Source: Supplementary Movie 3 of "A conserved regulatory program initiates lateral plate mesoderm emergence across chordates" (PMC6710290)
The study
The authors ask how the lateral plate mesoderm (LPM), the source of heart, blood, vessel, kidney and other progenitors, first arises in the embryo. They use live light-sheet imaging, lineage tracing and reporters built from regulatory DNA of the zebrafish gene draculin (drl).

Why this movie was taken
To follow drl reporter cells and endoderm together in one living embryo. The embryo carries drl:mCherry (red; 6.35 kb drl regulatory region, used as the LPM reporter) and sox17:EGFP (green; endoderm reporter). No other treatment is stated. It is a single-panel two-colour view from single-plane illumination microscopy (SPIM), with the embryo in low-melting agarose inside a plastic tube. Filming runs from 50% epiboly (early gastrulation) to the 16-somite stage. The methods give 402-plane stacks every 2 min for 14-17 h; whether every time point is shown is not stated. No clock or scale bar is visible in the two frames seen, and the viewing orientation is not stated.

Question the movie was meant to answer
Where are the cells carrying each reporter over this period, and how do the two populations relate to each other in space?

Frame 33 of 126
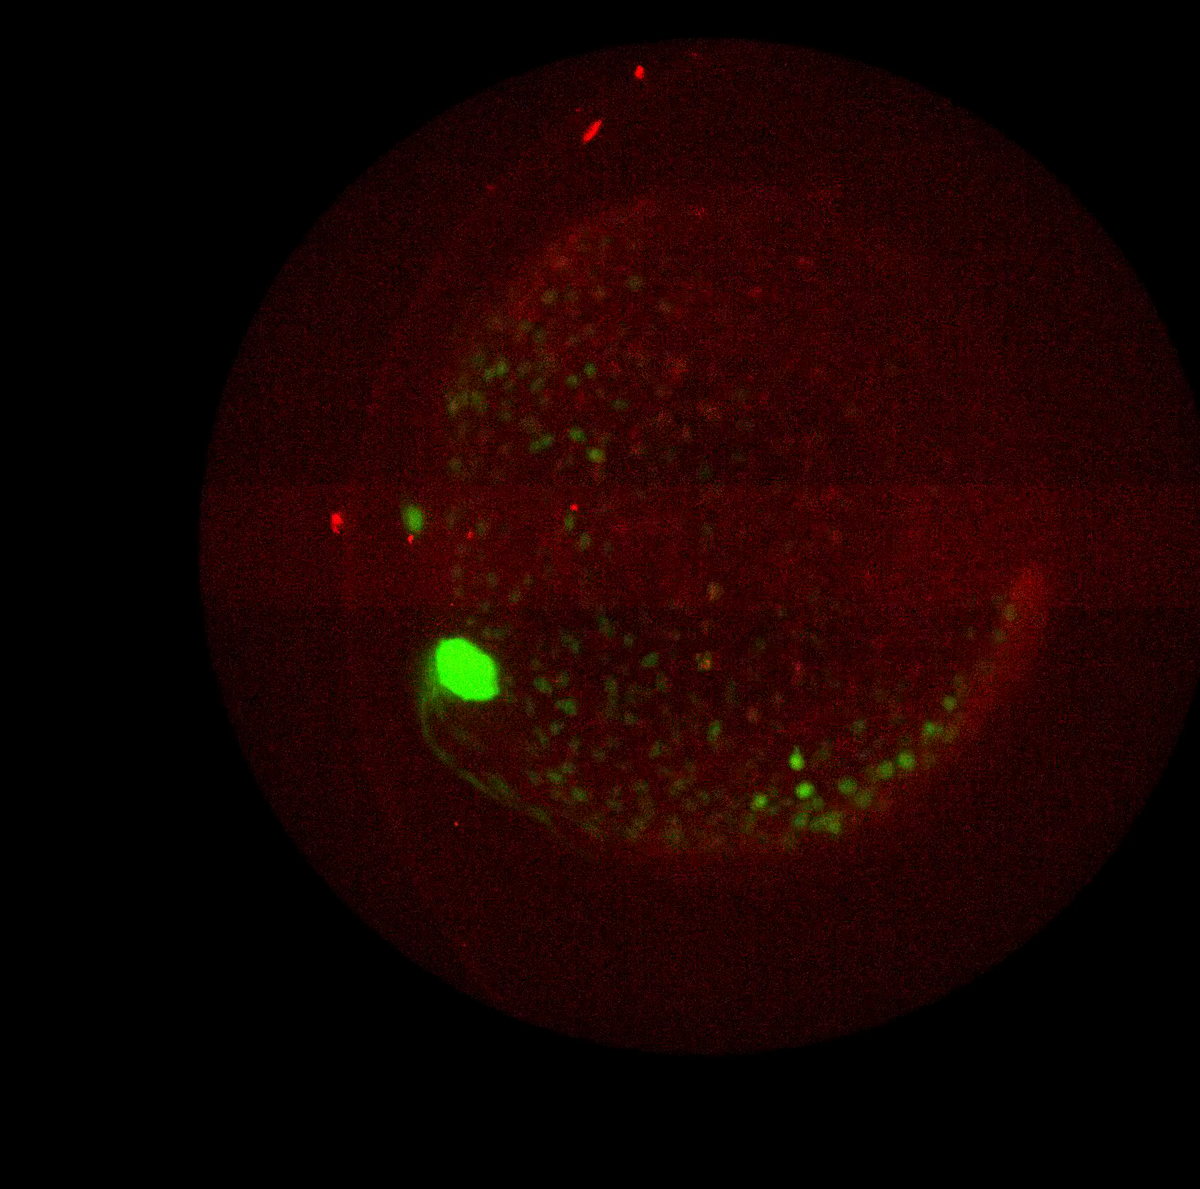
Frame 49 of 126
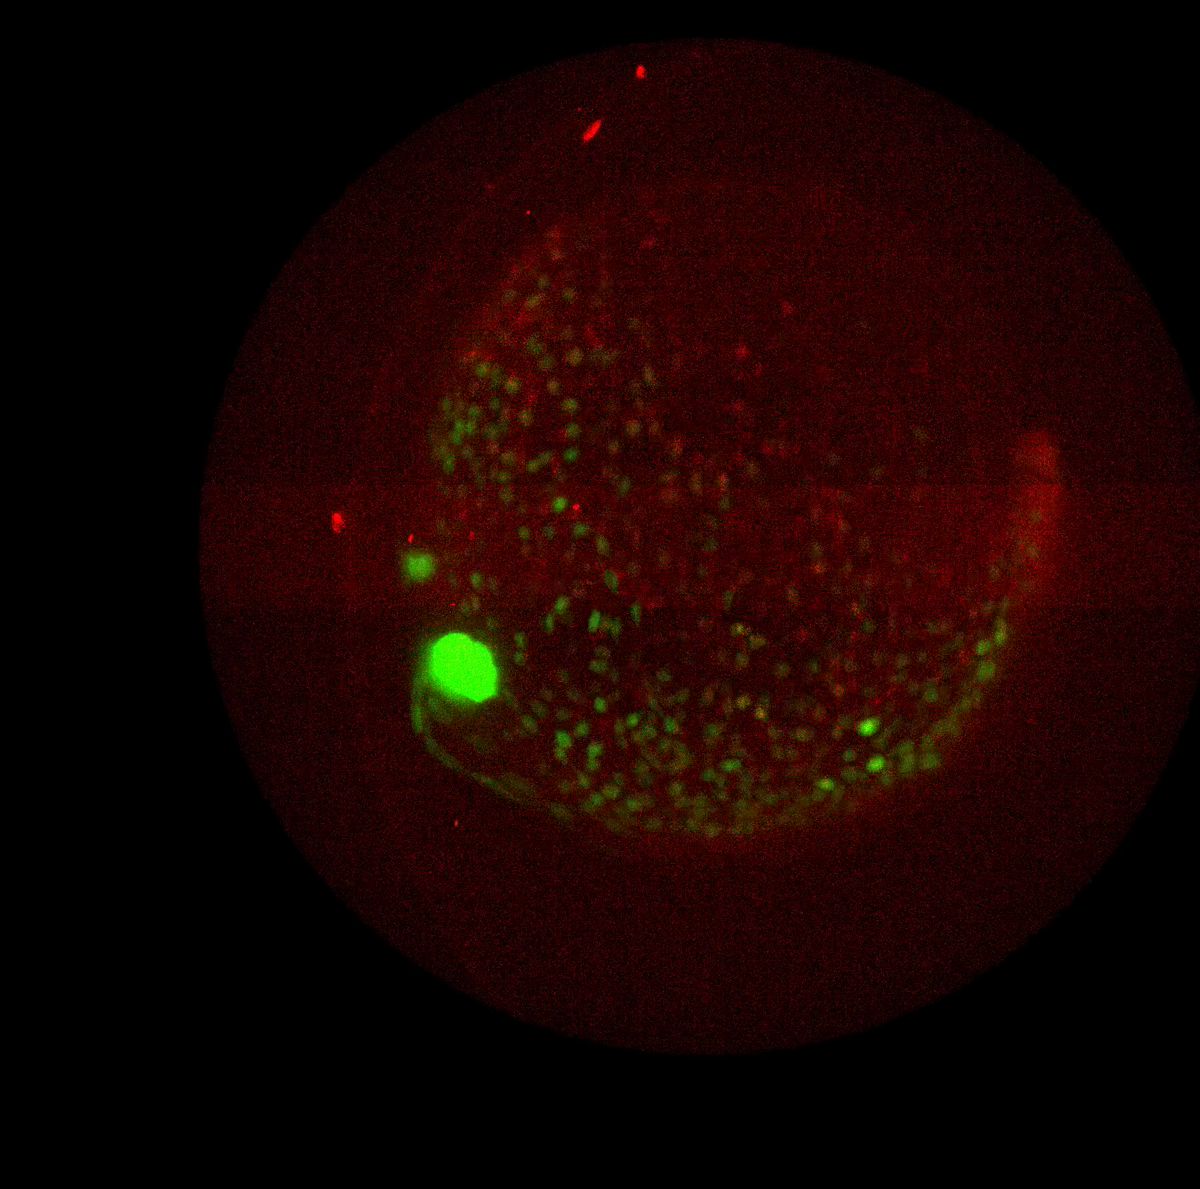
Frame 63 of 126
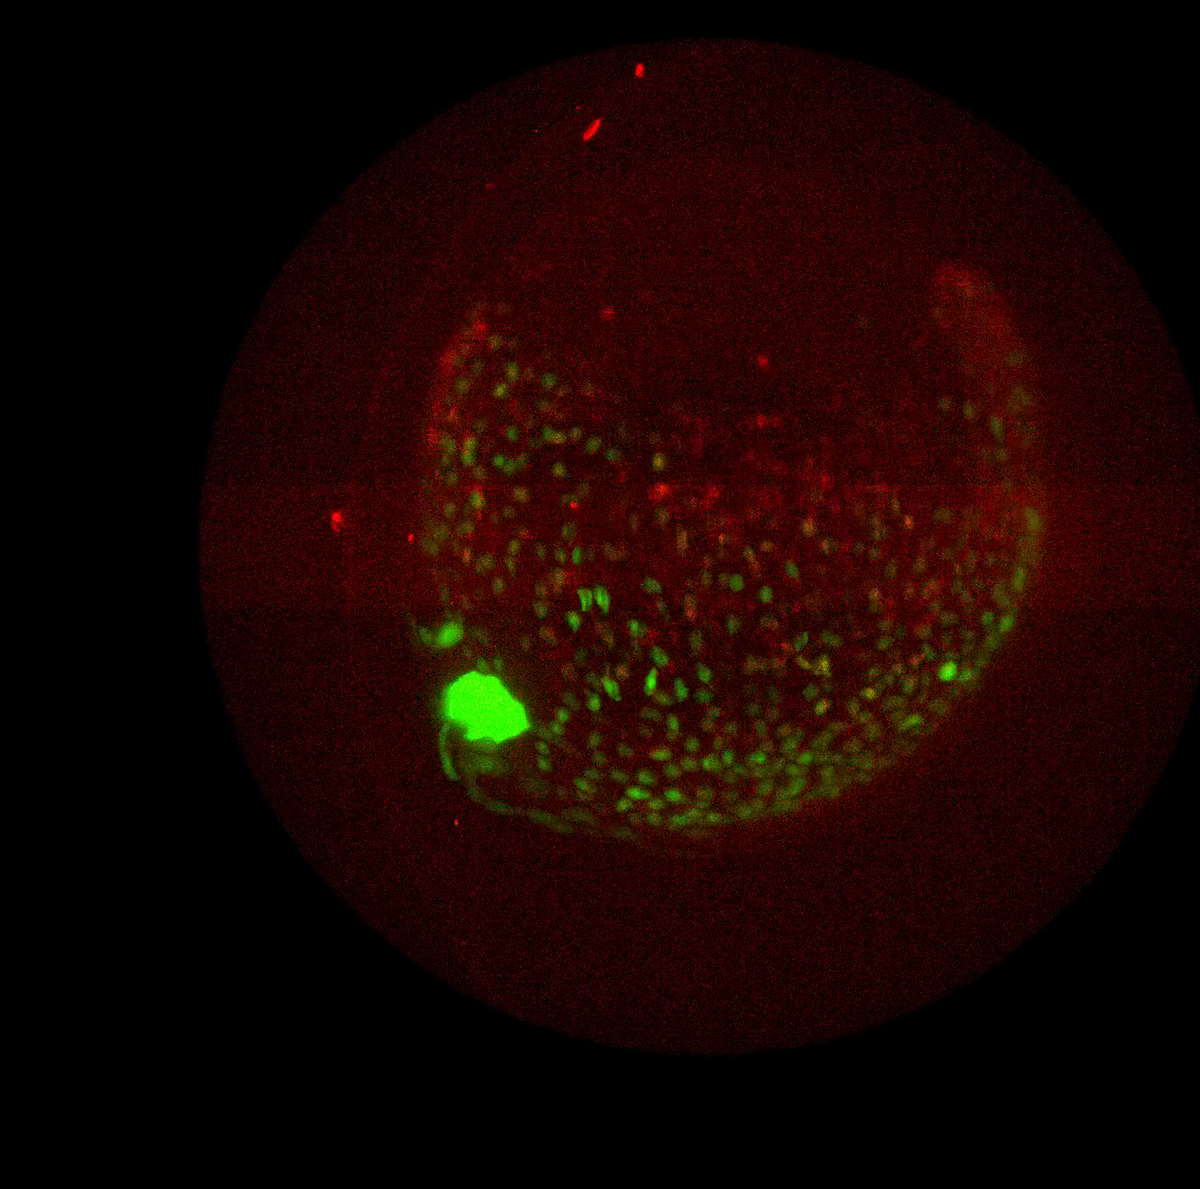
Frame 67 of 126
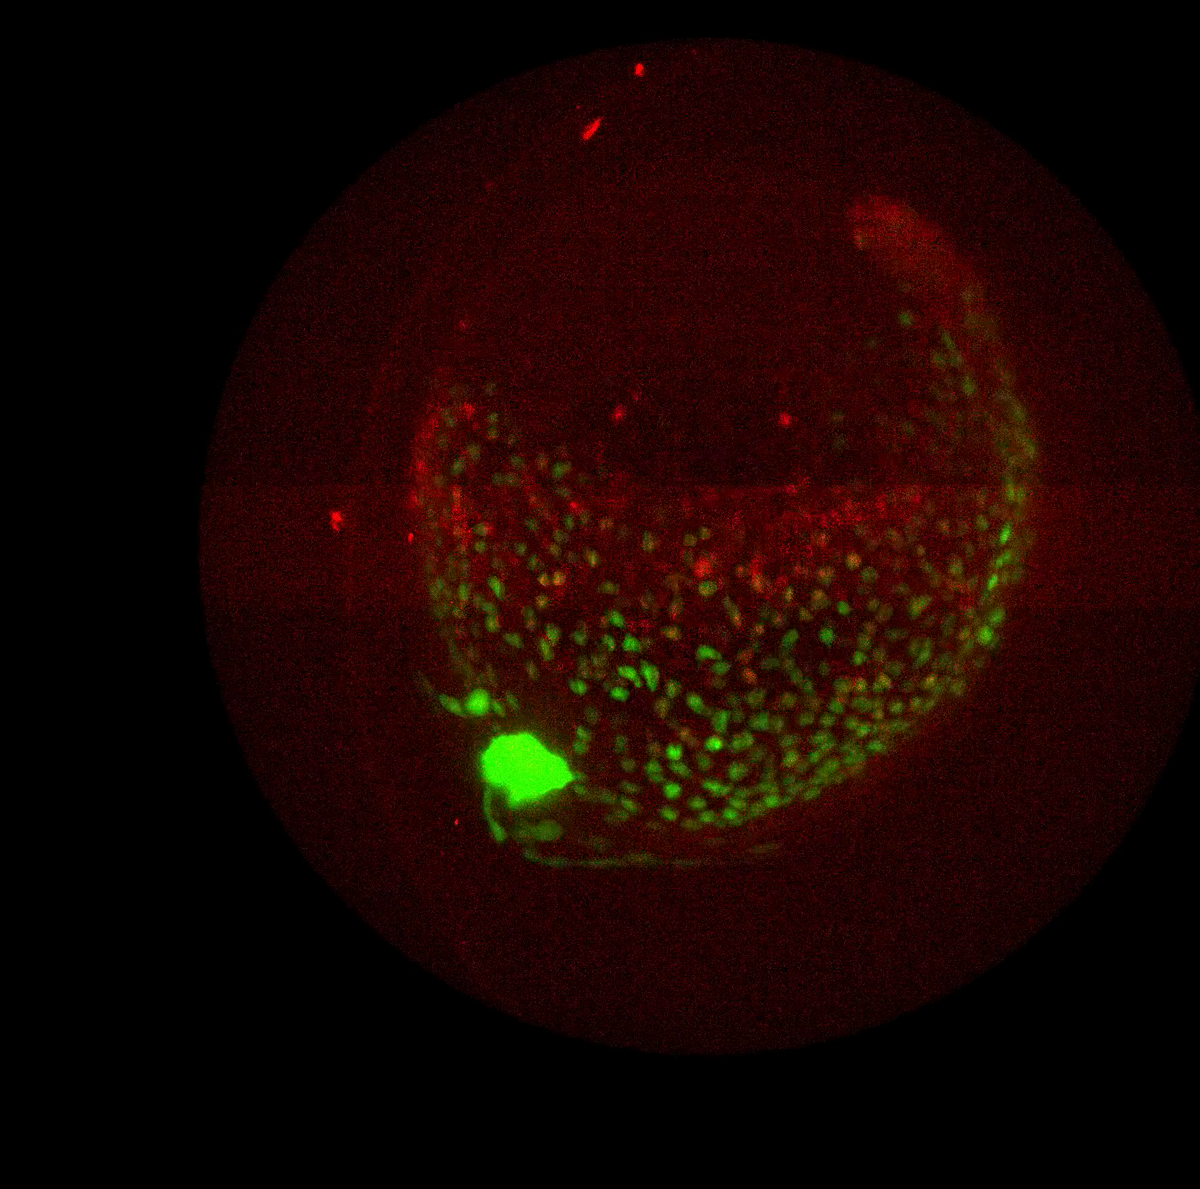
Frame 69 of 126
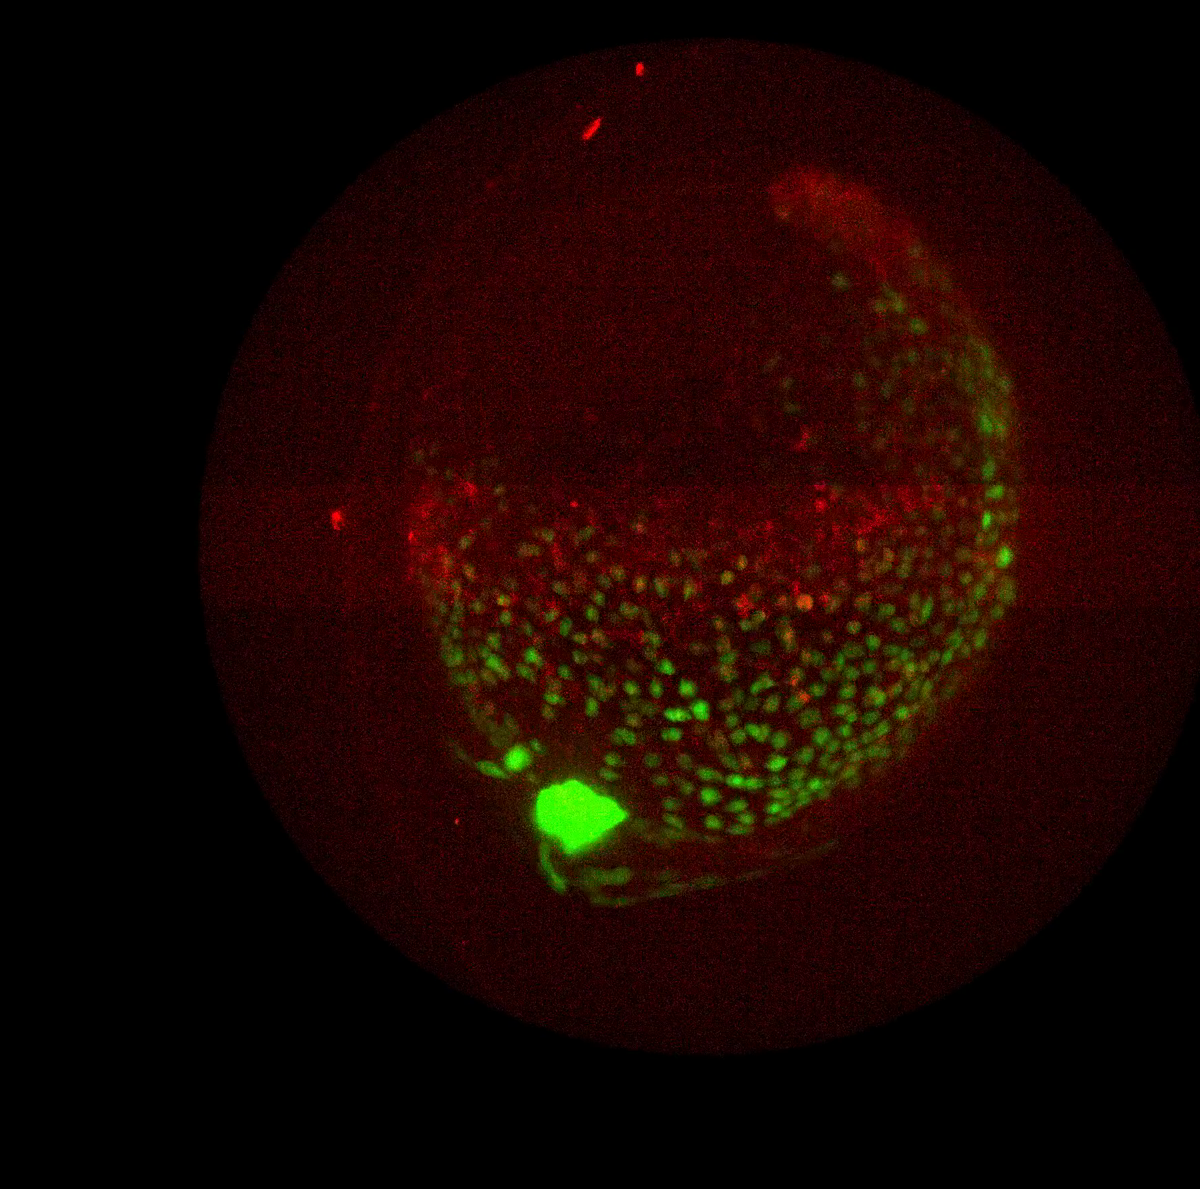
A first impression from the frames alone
Cells carrying both drl and sox17 reporters divide, and both daughters keep both signals. Seen: mixed-signal cells on the flank (clearest around frames 29-49) are followed by neighbouring pairs with the same mixed signal that move together. Another mixed-signal cell rounds, forms a dumbbell and leaves two bodies in frames 80-83. Chance overlap in depth should not give matched, co-moving pairs, and the far brighter forerunner mass gives little drl signal, which argues against bleed-through. Known: both endoderm and mesoderm come from Nodal-induced mesendoderm at the margin. Inference: some mesendoderm runs the drl and sox17 programmes together and is still proliferating before its fate is settled. The alternative is stable mCherry kept by cells already committed to endoderm.

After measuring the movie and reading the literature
Endoderm cells carrying a mesoderm reporter divide
In one zebrafish gastrula, two cells glowing with both an endoderm and a lateral-mesoderm reporter each split in two, and all four daughters kept both colours over about 27 frames, which fits sharing of reporter protein at division and does not show an undecided fate.

Two tests that the interpretation needs cannot be run here: nascent transcription of drl and sox17, and daughter fate. So 'before its fate is settled' is untested, and the paper's lineage tracing speaks against it.

What is seen is simpler. Endoderm and mesoderm arise together at the zebrafish margin, and the source paper already reports cells carrying drl:mCherry and sox17:EGFP together. In one embryo, two such cells on the flank round up and split at frames 38-40. All four daughters keep both colours: red exceeds the 95th percentile of random positions in 24-28 of 27-28 frames per daughter. A third, later cell forms a dumbbell at frame 82, but its daughters are lost in the crowd.

The colours belong to the same cells as far as a projection can show. Red and green centroids coincide just before each split, equally green neighbours lack red, and the very bright forerunner mass has red of only 4-6% of its near-saturated green. Not everything supports the first reader: adjacent matched pairs alone do not exceed chance, daughter B2's path is uncertain after frame 54, and A2's at frame 66.

Does the red come from the mother or is it new? Summed red drops in each daughter, roughly as sharing predicts. In family B the pair total then stays at the mother's level (9,045 to 8,963) while green doubles. In family A red rises to 1.3-1.6 times the mother's. So pure inheritance fits one family of two; new synthesis, mCherry maturation or a change of depth may explain the other. The idea that red falls steadily relative to green holds clearly for one daughter only.

Even active drl would not mean an open fate. sox17:creERT2 induced at shield labels endoderm only, and drl:creERT2 labels endoderm as well as LPM (Supplementary Fig. 1), with endoderm labelling declining at later induction (Supplementary Fig. 2). Independent work finds endodermal progenitors sharing mesodermal transcripts at 50% epiboly, distinct by 60%, and sometimes mitotic.

Movie 4 appears to be the same embryo and cannot resolve the divisions, so nothing is independently repeated. The paper reports and plots the overlap (Fig. 2); I found no mention of the divisions. This is a real but ordinary detail: known double-positive cells, in a proliferating embryo, divide. It covers two clear cases in one embryo and no wider group.

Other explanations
1. Undecided mesendoderm actively running both programmes, about 0.12. For: red accumulates in family A, red in the mothers rises over frames 28-37, drl:creERT2 at shield marks endoderm and LPM. Against: sox17:creERT2 marks endoderm only; sox32-positive cells are transcriptionally distinct by 60% epiboly; no daughter loses either colour.
2. Endoderm-committed cells in which the drl enhancer is still active: about 0.3, overlapping with the main explanation on fate. For: family A red, and drl:creERT2 still labels gut in many embryos when induced at bud (96%) and later. Not separable here.
3. Red and green cells overlapping in depth, about 0.03. Centroids coincide just before division and both colours split together, twice.
4. Bleed-through or chroma compression, about 0.02. Equally green neighbours lack red.
5. Two cells emerging from behind each other: about 0.05 for A and B, about 0.2 for C.

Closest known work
PMC6710290 (source, opened): the same double-positive population and its lineage outcome; no description found of individual divisions.
PMC7615190 (opened; nearest outside paper): sox32-positive endodermal progenitors at the zebrafish margin share mesodermal transcripts at 50% epiboly, are distinct by 60%, and include P-H3-positive mitotic cells at 5 hpf, at no higher rate than neighbours. Same: dividing endodermal progenitors with mesodermal expression. Differs: fixed embryos and scRNA-seq, no drl reporter, no followed daughters.
PMC5791662 and PMC13344959 (opened by word search only): no equivalent in the passages returned.
Left as new: live view of 2 double-reporter cells dividing, with 4 of 4 daughters keeping both signals.

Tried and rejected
Matched-neighbour argument: not significant in 5 of 5 windows. Same divisions in Movie 4: not resolvable. Later fate of C daughters: lost at 84-85. A clean green-only division as control: ambiguous, so those cells serve only as bleed-through controls. A steady red/green fall in all daughters: not upheld; clear in B1, weak or uneven in A1, A2 and B2. Debris as a brightness standard: only one of four spots was bright and steady enough; two are too faint and one varied 938-1,568.

